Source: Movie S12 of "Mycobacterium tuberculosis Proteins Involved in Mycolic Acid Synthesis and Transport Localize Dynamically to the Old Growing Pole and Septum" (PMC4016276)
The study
The authors express fluorescent fusions of Mycobacterium tuberculosis proteins in the non-pathogenic model Mycobacterium smegmatis mc2 155 and follow them by time-lapse microscopy as the bacteria grow and divide. Mycolic acids are major lipids of the mycobacterial envelope; MmpL3 is their proposed transporter.

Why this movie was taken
To follow MmpL3 together with Wag31, a protein already used as a marker of the old pole. MmpL3 carries GFP at its C-terminus (green) and is expressed from an acetamide-inducible promoter (0.02% acetamide); mCherry-Wag31 (red) is expressed constitutively. Left panel: bright field (blue), GFP and mCherry merged. Right panel: GFP and mCherry only. Wide-field fluorescence, live bacteria under an agar pad at 37 °C. The clock runs from 0 to 15 h, about one frame per hour; time 0 follows a three-hour pre-incubation at 37 °C. Scale bar 5 µm.

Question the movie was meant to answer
Where in the cell is MmpL3-GFP found, does its distribution change as the bacteria grow and divide, and how does it compare with that of mCherry-Wag31?

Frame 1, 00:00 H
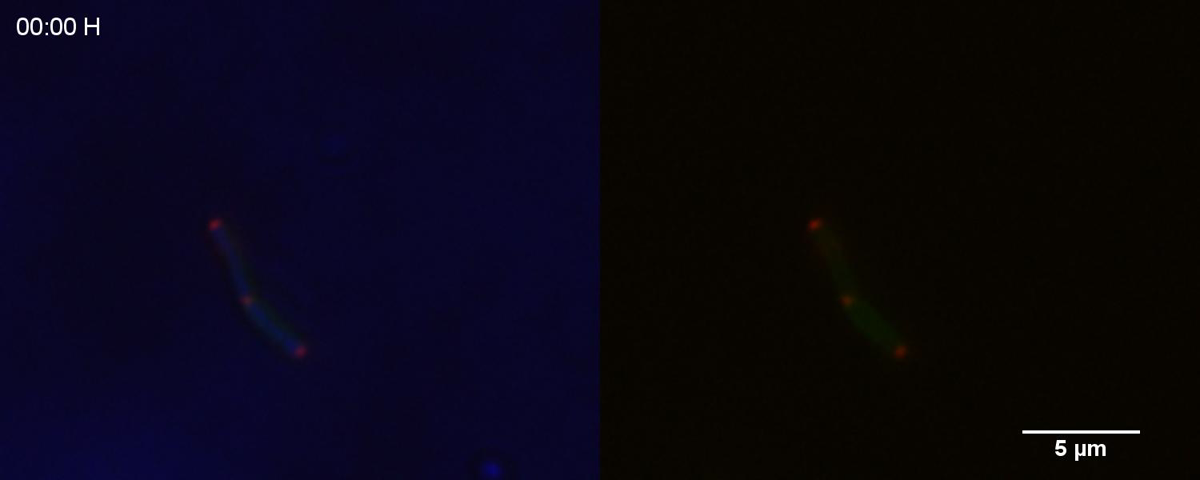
Mycobacteria grow by inserting new envelope near their poles rather than along their side walls. Wag31, the mycobacterial DivIVA homologue, assembles on the inner face of the membrane at the poles, where it organises this growth, and it also appears at division sites. In other work, the old pole usually elongates faster than the pole newly made by division. New envelope needs mycolic acids: MmpL3, an inner-membrane protein, is thought to move them across that membrane as trehalose monomycolate, for building the outer mycolate layer. The movie asks whether this transporter gathers where Wag31 marks the growth machinery or spreads through the membrane, and whether that changes over the cell cycle.

At the start, the bacterium is late in division or has just divided: mCherry-Wag31 forms a focus at each outer tip and another, about as strong as the dimmer tip, at the bend between two segments, each 3 to 4 µm long. The middle focus probably marks a septum or newly formed poles. One segment also carries a broad, faint Wag31 haze along its side, probably out-of-focus protein not yet gathered into a focus. MmpL3-GFP is faint and diffuse, with no clear polar enrichment, and stronger in the other segment. That difference may mean the septum has already separated the two compartments, although focus could contribute. The weak signal probably reflects low accumulation of the induced fusion, so its preferred location is not yet readable.

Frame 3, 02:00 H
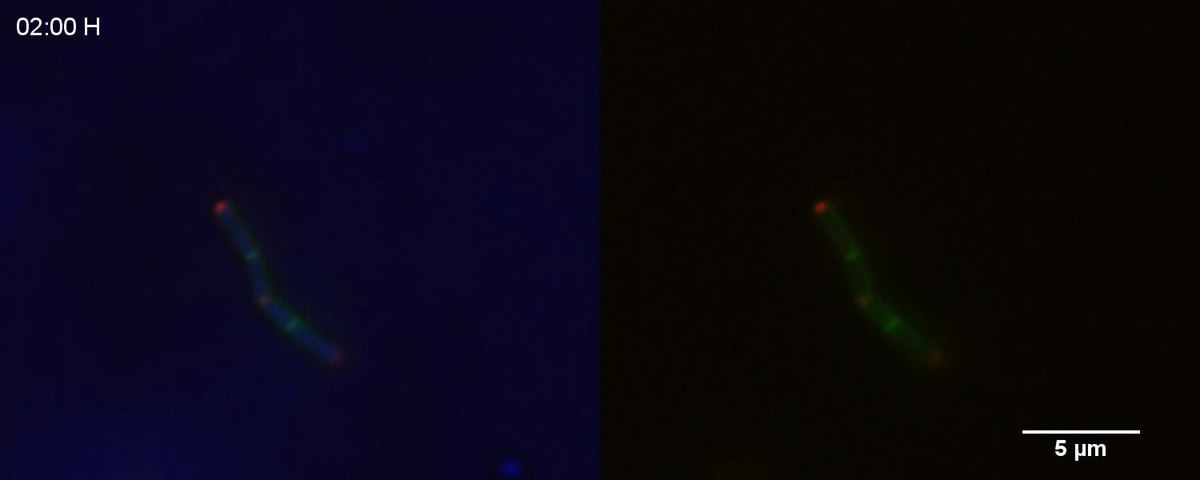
The bacterium now behaves as two sister cells, each preparing its own division. MmpL3-GFP is diffuse at 1 h, but by 2 h it forms a transverse band across each sister, probably a new septum. This supports reading the middle Wag31 focus as the abutting new poles left by the previous division. Each sister has lengthened steadily, by about a quarter.

Both bands lie nearer the shared new poles than the outer old poles, as expected if the old poles grow faster. In one sister no Wag31 rises above the cell body at the band, so MmpL3 seems to arrive at the division site before detectable Wag31, possibly to supply mycolates for the future poles. In the other, the broad Wag31 haze present since the start reaches the band, so the order is less certain there, although no compact focus has formed. A septum also contains two closely apposed membranes, so even evenly spread MmpL3 would look brighter there; both bands are a little more than twice as bright as the neighbouring membrane.

MmpL3-GFP has also brightened overall, consistent with continuing induction. It is at most slightly raised at the Wag31-marked outer tips, within what leakage from the strong Wag31 signal could add. One outer Wag31 focus looks weaker, probably from defocus.

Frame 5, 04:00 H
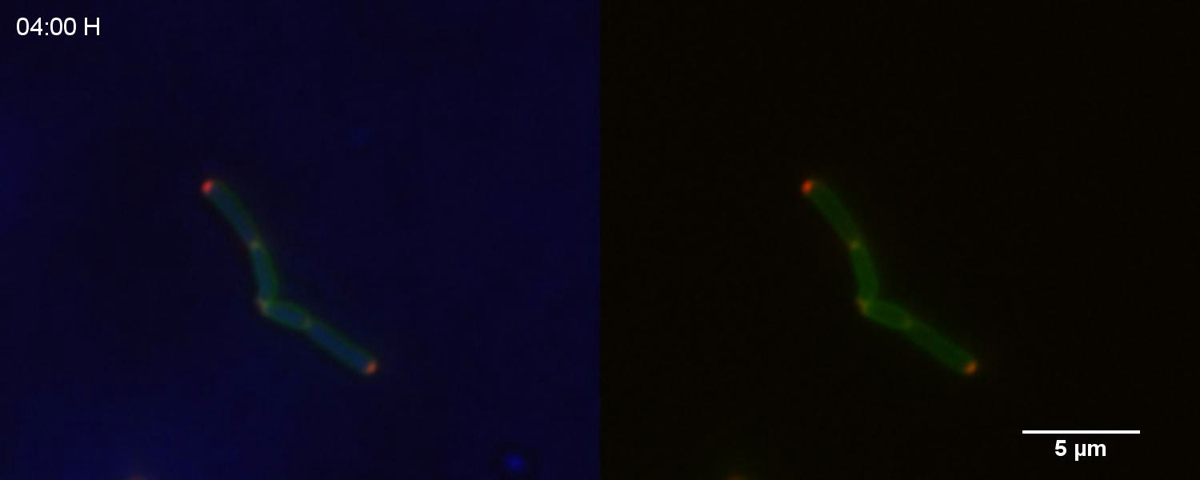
Both sisters are completing the divisions begun at the MmpL3-GFP bands. mCherry-Wag31 joins both sites, faintly at 3 h and clearly at one by 4 h, so its compact accumulation follows that of MmpL3. In the sister with the earlier Wag31 haze, the haze gives way to this clear focus, which suggests scattered Wag31 is gathering at the site. Wag31 is probably assembling on the membranes that will become new poles; the envelope narrows at the septum of the sister where Wag31 is weaker.

Growth is asymmetric in only one sister since 2 h: its outer, old-pole compartment gains about 0.9 µm against 0.55 µm for its inner one, while the other sister's two compartments each gain about 0.7 µm. The original sisters bend sharply at their junction between 3 and 4 h, probably as their shared outer wall gives way, although they still touch.

The MmpL3-GFP bands weaken to roughly 1.5 times the neighbouring membrane, which may mean redistribution after septation, though focus also changes. By 4 h MmpL3 traces the cell outlines, fitting an inner-membrane protein. Its signal is also about 1.5 times higher at the Wag31-marked outer tips than along the cell just behind them; leakage from strong Wag31 could supply part of this, so the polar excess is tentative. The dim outer Wag31 focus has recovered, consistent with earlier defocus.

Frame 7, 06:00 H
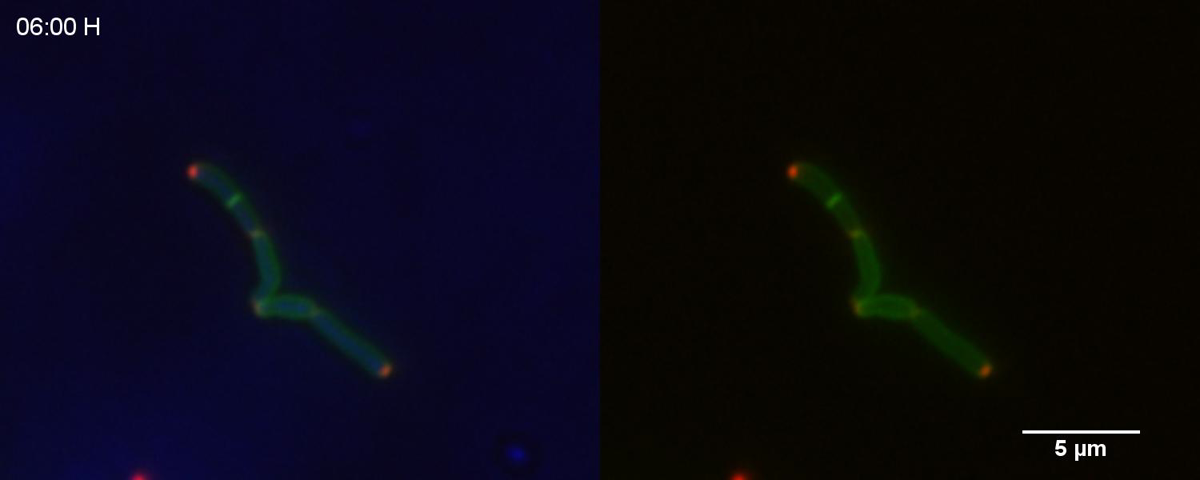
One of the four daughters has started its next division: by 6 h the outer cell nearest the previously clear Wag31 division focus has a sharp transverse MmpL3-GFP band, absent at 5 h. As at 2 h, the band lies somewhat nearer the new pole, roughly four hours after the previous round. It carries at most a faint Wag31 trace, much weaker than the focus at the neighbouring earlier site, so MmpL3 is already concentrated here while Wag31 is only beginning to show, if present at all.

The earlier division sites keep only a weak MmpL3 line, about 1.3 to 1.6 times the neighbouring membrane against about 2.5 to 3 for the new band in the same well-focused frame. They too have two apposed membranes, so membrane doubling alone is a less likely cause of the sharp band, and real MmpL3 redistribution after septation is supported, though their rounding poles may differ in geometry.

The old-pole cells have each gained about 0.7 µm. One inner sister kept pace and the other gained only 0.4 µm, but the old-pole cells remain longer, which may be why one divides first. The inner cells have brighter MmpL3-GFP outlines; slower dilution cannot be the whole reason, since one of them grew as fast as its outer sister. Wag31 still dominates the outer tips, where MmpL3 is raised about 1.6-fold, far less than Wag31.

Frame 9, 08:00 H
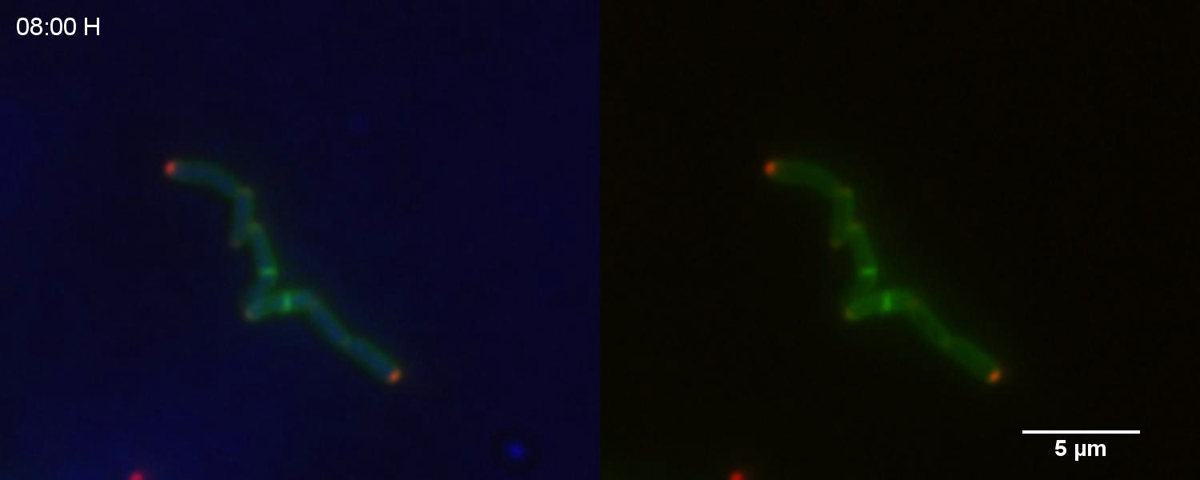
All four second-generation cells have now formed septa, the longer old-pole cells first. The old-pole cell that was banded at 6 h has split by 7 h. The other old-pole cell forms its MmpL3-GFP band at 7 h, and both inner cells follow by 8 h. Three of the four cells were about 4 µm long when banded, but the last inner cell septates at just under 3 µm, so reaching one fixed length is not the trigger; other M. smegmatis imaging also found no characteristic division length [PMC3438161].

Each band is brief. The one at 7 h has gone by 8 h, leaving a narrowed junction, while the inner bands stay sharp in the same frame, so defocus does not explain the loss. MmpL3 probably gathers during septum formation and then disperses. The new bands again lack a distinct Wag31 focus, and Wag31 is only faint at the recently closed sites.

The first cell to split bends at its new junction, and its inner daughter slips alongside its neighbour, probably as the outer wall gives way. The old-pole daughter gains about 1.2 µm from 6 to 8 h, roughly twice its sister's gain. Its Wag31-rich tip carries about 1.5 times the MmpL3-GFP signal of the membrane behind it, so the faster-growing pole may hold modestly more transporter, with some contribution from Wag31 leakage possible.

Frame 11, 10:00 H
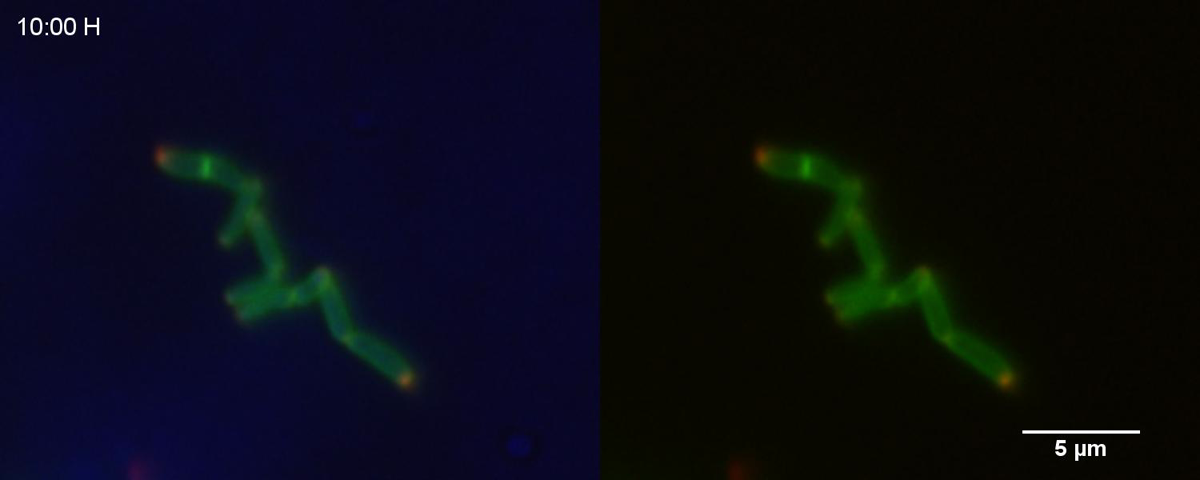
The old-pole lineage that divided first enters another round: its outer cell has lengthened by roughly 0.9 µm since 8 h and forms a sharp MmpL3-GFP band at 10 h, absent at 9 h. Its line has shown bands at 2, 6 and 10 h, a cycle of about four hours. Again no distinct Wag31 focus is visible at the band, but this one lies close to mid-cell, so displacement toward the new pole is not a fixed rule.

Both inner cells complete the divisions begun at 8 h. One band has largely dispersed by 9 h; the other weakens then and fades further by 10 h, with faint Wag31 at these junctions, repeating the earlier order. Sharp bending at the junctions folds two inner daughters side by side, consistent with abrupt outer-wall rupture.

At 9 h, in good focus, MmpL3 outlines every cell and also forms a cap at both Wag31-rich outer tips, about 1.6 times brighter than the membrane just behind, whereas exposed poles with weaker Wag31 show little or no such cap. Leakage from Wag31 is unlikely to account for all of it, so MmpL3 seems modestly enriched at the old poles. In other work MmpL3 likewise prefers the old pole [PMC10148836]. The tips' dimmer Wag31 at 10 h is probably defocus.

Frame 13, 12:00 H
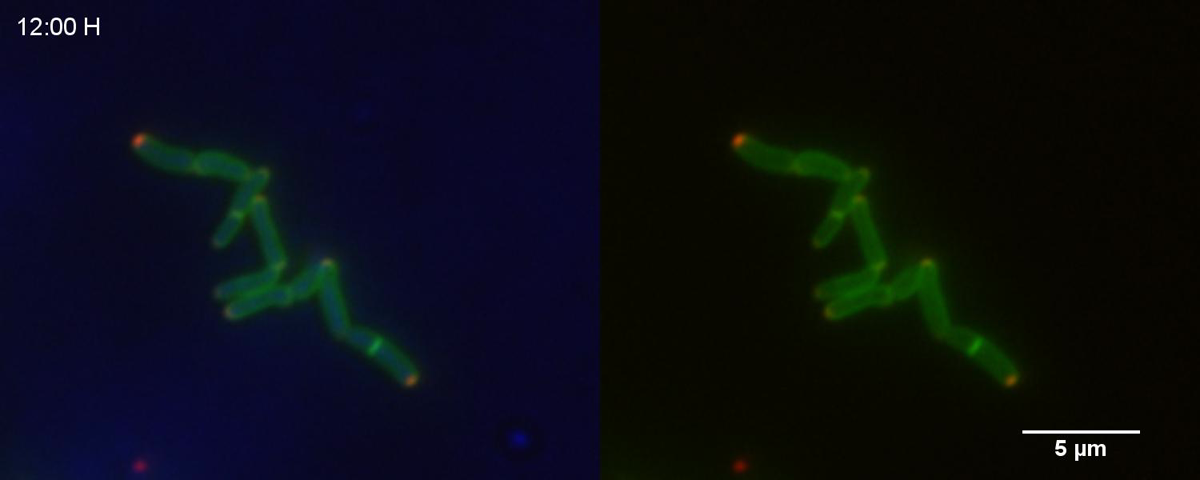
A third round of division continues, with MmpL3-GFP concentrating at one septum after another. The first old-pole cell loses its band by 11 h, leaving a narrowed junction with faint Wag31. Its inner sister forms a band at 11 h that is weaker by 12 h, and the opposite old-pole cell forms a sharp one at 12 h. From their shared band at 6 h, the first pair took about four and five hours, with the old-pole sister again ahead. The opposite old-pole line shows bands at 2, 7 and 12 h, a cycle near five hours.

The 12 h band lies about 1.4 µm from the newer pole and 2.2 µm from the Wag31-marked old pole, so off-centre septation recurs without being universal. No distinct Wag31 focus marks it yet.

The outer Wag31 foci are bright again at 11 h, confirming defocus at 10 h, and the MmpL3 caps there are again about 1.4 to 1.5 times the membrane behind them. Wag31 also marks exposed poles from earlier divisions, but at most of these MmpL3 merely follows the outline. MmpL3 thus shares both the division site and, modestly, the old poles with Wag31, but it favours septa whereas Wag31 is strongest at the old poles.

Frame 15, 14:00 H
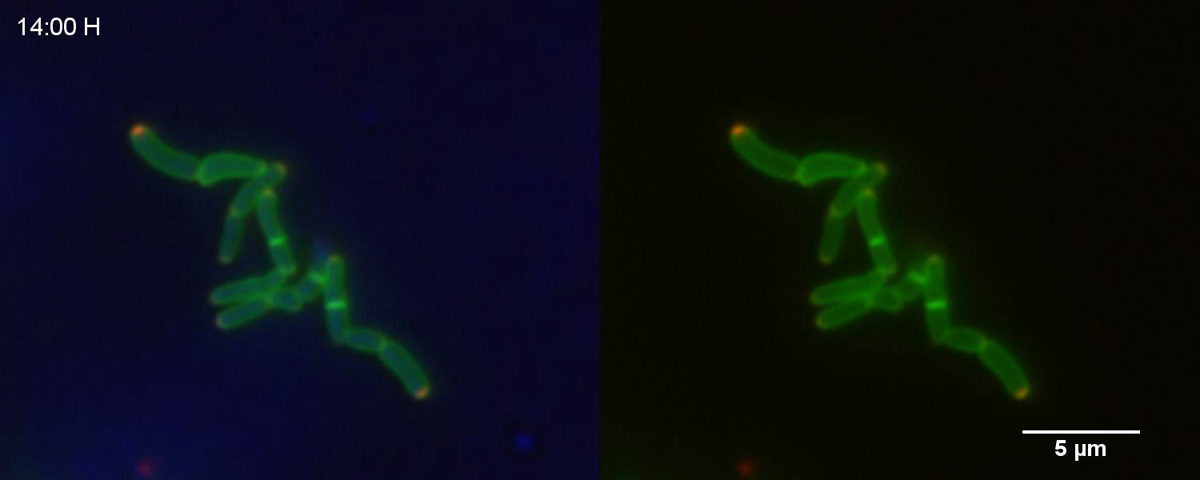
The inner cells now reach division, while MmpL3-GFP leaves the septa that have matured. The opposite old-pole cell's band weakens at 13 h and is gone by 14 h, leaving a narrowed junction with at most faint Wag31. Its inner sister forms a band at 13 h that is sharper by 14 h, so from their shared band at 7 h the pair took about five and six hours, the old-pole sister again leading. This new septum lies about 1.5 µm from the newer pole and 2.1 µm from the Wag31-marked older one.

Among the other inner cells, one gains a band at 13 h and loses it by 14 h, another gains one at 14 h, and a third probably does, since its signal runs across the cell and is nearly as strong, though overlap with a neighbour could contribute. Sharp and dispersed sites share a focused frame, supporting recruitment followed by release. No distinct Wag31 focus marks the clear new bands.

The first old-pole cell has lengthened by roughly 0.5 µm but is unbanded, so its four-hour rhythm has not held exactly. At about 3.3 µm it is still shorter than the 4.0 to 4.4 µm its line had reached at earlier bands, so slower elongation may explain the delay. Its sister shows an MmpL3-GFP signal about a third brighter, so the transporter level differs between cells born from one division.

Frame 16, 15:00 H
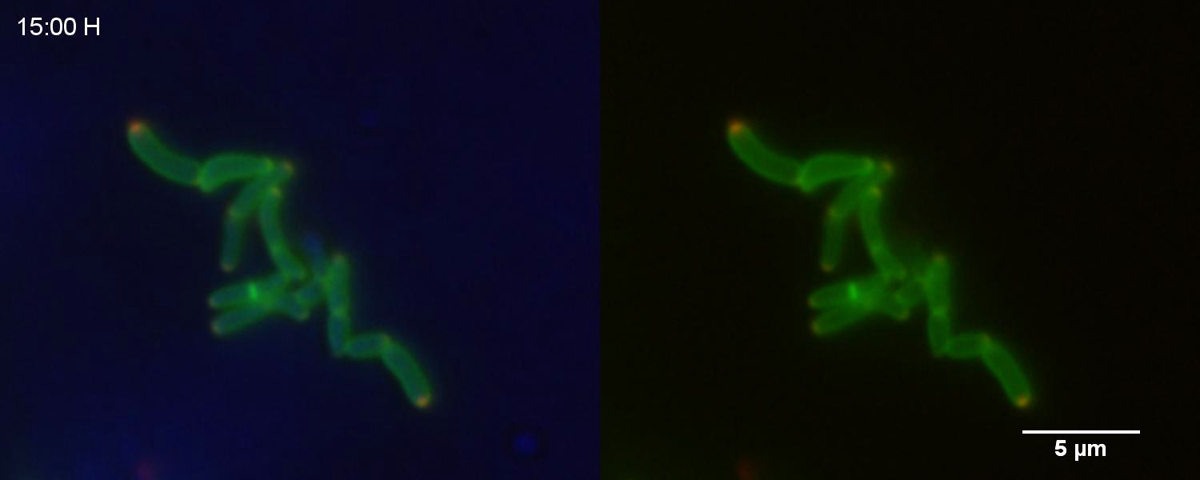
MmpL3-GFP has left the septa it marked at 14 h and gathered at a new one. Both clear bands are now only faint traces, with a narrowed junction at the one in the opposite line's inner cell, so these septa are probably maturing. Meanwhile, one of the two side-by-side inner cells forms a sharp band near mid-cell, about 1.8 µm from its Wag31-marked tip, again without a Wag31 focus. Parts of the cluster are softer here, which may exaggerate the fading, and the probable third site at 14 h cannot be resolved.

Wag31 is now more distinct at the junctions whose bands had dispersed by 14 h, including the opposite old-pole cell's, supporting its later, lasting accumulation at the poles being made.

The first old-pole cell remains unbanded five hours after its 10 h septum. It is only about 3.6 µm long, still short of its line's earlier 4.0 to 4.4 µm at banding, having grown about 0.33 µm per hour against about 0.5 in the previous cycle. Slower growth is therefore the simplest reason for the late septum, without a separate block to division. Overall, MmpL3 outlines the membrane, shows a modest cap at the old poles and visits each septum strongly for roughly one to two hours, while Wag31 stays concentrated at the old poles, at least for this induced fusion sampled hourly.

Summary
Mycobacteria extend their envelope near the poles, and each division makes two new poles. Wag31 organises polar growth; MmpL3 is thought to export the mycolates the new envelope needs. At 0 h, mCherry-Wag31 marked both outer tips and the junction between two sisters, while MmpL3-GFP was faint and diffuse. MmpL3 then brightened, probably through continuing induction, and traced the cell outlines, as expected for a membrane protein, with a modest cap at the Wag31-rich old poles.

At each division it formed a sharp transverse band, then largely dispersed within about one to two hours. Both sisters were banded at 2 h; their four daughters followed between 6 and 8 h, and further rounds ran from 10 to 15 h. Wag31 usually became distinct at these sites only as the bands faded, then persisted at the new poles. Old-pole daughters were usually longer and banded before their sisters, although at least one sister elongated just as fast. Daughters bent sharply at several junctions, probably as the shared outer wall broke, producing a folded cluster.

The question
Largely answered. MmpL3-GFP lies along the cell outline and gathers transiently at septa, so its distribution does change with the cell cycle: bands are clear at 2, 6, 8, 10, 12 and 14 h, and the 8 h bands had dispersed by 10 h. It is also modestly enriched at the old poles, about 1.4 to 1.6 times the adjacent membrane in focused frames. Leakage from Wag31 may add to this but probably does not explain it: in the companion movies, GFP alone shows no cap at equally Wag31-rich tips, while MmpL3-GFP without mCherry usually brightens at its outer tips. Other work also places MmpL3 with Wag31 at the poles, mainly the old one, and at the septum [PMC10148836]. mCherry-Wag31 instead stays strongly concentrated at the old poles throughout and appears at division sites later, as at 4 and 15 h. The two share sites but differ in timing and in relative strength. Hourly sampling, rising expression and focus limit the answer.

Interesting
1. MmpL3 bands preceded distinct Wag31 foci at most septa. Mycolate transport may be recruited by the division machinery rather than Wag31. I am moderately confident of the order, but not of the cause: a Wag31 haze overlapped one 2 h band and a faint trace the 6 h band. Doubled membrane explains part of the brightness, since a fusion of MmpL3's membrane domain also bands in a companion movie, nearly twofold against up to about threefold here. Imaging every few minutes with an FtsZ marker, then depleting FtsZ or Wag31, would test it.

2. Old-pole sisters banded about an hour earlier in two pairs banded together (at 6 and 7 h). Being larger and growing faster may bring them to division sooner, but cells banded at anything from about 3 to over 4 µm, so no common division size is involved. I am moderately confident, given one founder lineage. LamA, which promotes asymmetric growth, recruits MmpL3 to the old pole in other work [PMC9678360]; tracking many lineages with and without it would test the link.

3. The first old-pole line showed bands at 2, 6 and 10 h, but none by 15 h. Its cell was then only about 3.6 µm long, against 4.0 to 4.4 µm at earlier bands, and had grown about 0.33 rather than 0.5 µm per hour. Slower elongation probably delayed division; accumulated MmpL3-GFP, light damage or changing pad conditions might slow growth, and chance variation is possible. My confidence is moderate for the slowing and low for its cause. Different inducer and light doses, with uninduced controls, would separate these.

